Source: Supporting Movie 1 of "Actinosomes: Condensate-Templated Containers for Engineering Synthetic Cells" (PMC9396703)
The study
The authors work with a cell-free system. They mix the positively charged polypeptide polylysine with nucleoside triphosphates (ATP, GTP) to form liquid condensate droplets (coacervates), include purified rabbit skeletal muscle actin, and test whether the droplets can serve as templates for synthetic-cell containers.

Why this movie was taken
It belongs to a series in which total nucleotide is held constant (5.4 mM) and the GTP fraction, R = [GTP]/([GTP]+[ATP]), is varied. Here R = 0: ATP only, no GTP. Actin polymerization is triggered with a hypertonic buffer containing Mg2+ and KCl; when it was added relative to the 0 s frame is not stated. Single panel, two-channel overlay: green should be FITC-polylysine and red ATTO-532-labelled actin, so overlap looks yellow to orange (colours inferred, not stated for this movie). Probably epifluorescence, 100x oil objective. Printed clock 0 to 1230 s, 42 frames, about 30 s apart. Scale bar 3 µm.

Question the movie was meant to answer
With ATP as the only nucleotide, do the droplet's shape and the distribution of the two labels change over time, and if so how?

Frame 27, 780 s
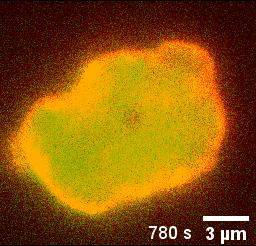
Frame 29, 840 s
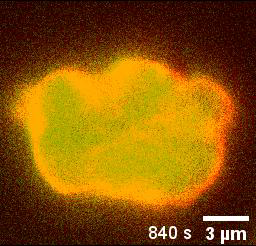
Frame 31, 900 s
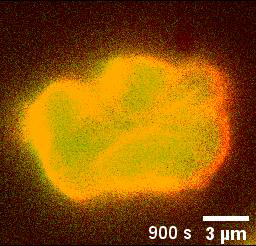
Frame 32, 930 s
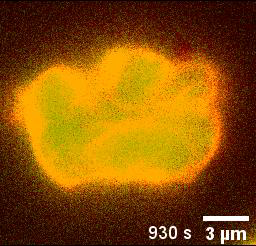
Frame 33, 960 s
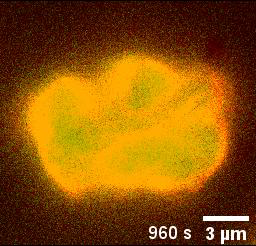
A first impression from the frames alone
Curved, roughly parallel actin ridges suggest wrinkles or internal partitions. Frames: by 840 s oblique bands are clear; one becomes a curved ridge by 870-930 s, and several nearly parallel streaks run toward the far end at 930-990 s. They turn with the outline. Inference: they could be wrinkles of a compressed shell on a face of the body, or bundles dividing the core. In established thin-film mechanics wrinkle spacing depends on layer and core stiffness, so spacing could measure the shell. If they are internal walls, an ATP-only coacervate would be compartmentalising itself. Widefield projection cannot separate these.

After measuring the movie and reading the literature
Creases in one crumpling actin-coated droplet
In the one ATP-only droplet filmed, bright bands of actin appear across its face as it shrinks and move with it; they are probably folds in its skin, like those the authors show by electron microscopy in a related sample, but depth was not measured and internal walls cannot be ruled out.

The test that would settle this finding, optical sections through a crumpled droplet, does not exist in the material, so fold versus internal wall stays an inference. Everything below rests on one droplet in one R = 0 movie.

A droplet of polylysine and ATP, coated with actin, shrinks and loses its round shape over 20 minutes. The first reader saw curved, oblique actin bands across its face at 840-990 s and proposed wrinkles or internal walls.

The bands are real. Interior ridge strength rises from 1.8 to 3.7 times shuffled noise between frames 22 and 31. Part of the absolute rise is simply that actin brightens; relative to brightness it grows about 1.5-fold. In 5 of 5 frames around the reference the pattern matches frame 31 better in the body's own frame (0.51-0.70) than at wrong rotations (at most 0.25), although at frame 33 the fixed-position match is nearly as good. Faint bands exist from frames 26-28. There are two or three ridges, 1-3 µm apart and unevenly spaced, with weak overall alignment. Their fading after frame 34 is at least partly display saturation.

Folds in the skin are the most likely reading, about 70%. The bands strengthen as projected area falls, come after the outline has lobed, and look continuous with its notches; the last two are judgements by eye. The paper itself reports crumpling 'like a crumpled sheet of paper' with buckling, and SEM of an R = 0.55 structure with 'several folded surfaces'.

Several results do not help this reading. Ridge strength also rises as the green rim softens (-0.76), as a shift of focus onto a face would give; the red rim and frame-to-frame changes do not agree with that. Polylysine is not lower on the main ridge, but green is clipped there. The positive red-green correlation existed before clear ridges and so cannot exclude walls. The R = 1 movie shows no organised band by eye, yet the ridge measure was not lower there, so it is not a passed control. An R = 0.7 movie shows one brief oblique polylysine band. Figure 2a's R = 0 example collapses by 120 s with no ridge marked.

Spacing cannot gauge shell stiffness here: shrinking core-shell spheres have a defined wavelength, this droplet does not. What remains new is a live view, in one droplet, of folding the paper already reports. Self-made compartments have no positive evidence. Low interest.

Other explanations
1. Focus or body height moving onto a face whose folds already existed: about 13%. For: green rim slope falls from 15.7 to 10.0 per px over frames 20-31 and anticorrelates with ridge strength (-0.76). Against: red rim slope is only weakly related (-0.24), and frame-to-frame changes go the other way (+0.47 red, +0.35 green, 11 steps). This changes the timing; the bands would still be folds. 
2. Actin sheets or bundles crossing the core: about 13%. For: widefield cannot exclude it; 5 of 5 persistent frames would look the same. Against, weakly: red and green correlate positively in the core (0.38-0.49; shifted null at most 0.26-0.31), with no polyK gap on the main ridge. But this correlation was 0.33 (null maximum 0.24) in frames 22-25, before clear ridges, so it is not specific to ridges; green is clipped and cross-talk possible. No exchange test exists. 
3. Noise, compression or display artefact: about 4%. Against: body-frame persistence and shuffled null. Rising brightness and clipping do shape the time course.

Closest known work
PMC9396703 (source; passages, Figures 2, 3 and S11 opened) is nearest: same system, crumpling and buckling, folded surfaces by SEM at R = 0.55. Left as new: only the live appearance of bands in one R = 0 droplet. 
PMC10766550 (passages opened): shrinking core-shell spheres buckle into periodic patterns and ridge networks with a wavelength set by stiffness ratio and geometry; here gaps are irregular and the material differs. 
PMC12613320 (passages opened): thin polymer capsules fold around oil droplets by elastocapillarity; similar folded skin, different driver. 
PMC11892344 (abstract only): graphene oxide shell buckles on an evaporating drop. 
PMC11009352 and PMC13039813 (abstracts only): actin shells, rings or discs in condensates, without a crumpling skin.

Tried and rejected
Red-green relation to separate wall from fold: inconclusive (green ceiling about 172, possible cross-talk, correlation already present before ridges). Spacing as a stiffness gauge: two or three ridges, unequal gaps, one droplet, so no wavelength. Ridge measure as a control on other movies: R = 1 gave 3.8-6.2 and R = 0.7 gave 6.5-11.5, not lower than the main movie; those droplets are so small that the margin was 8 px and rim light may leak in, so the control failed rather than passed. Focus as the cause: mixed evidence, not rejected. First ridge script failed on a library argument, redone in a check.

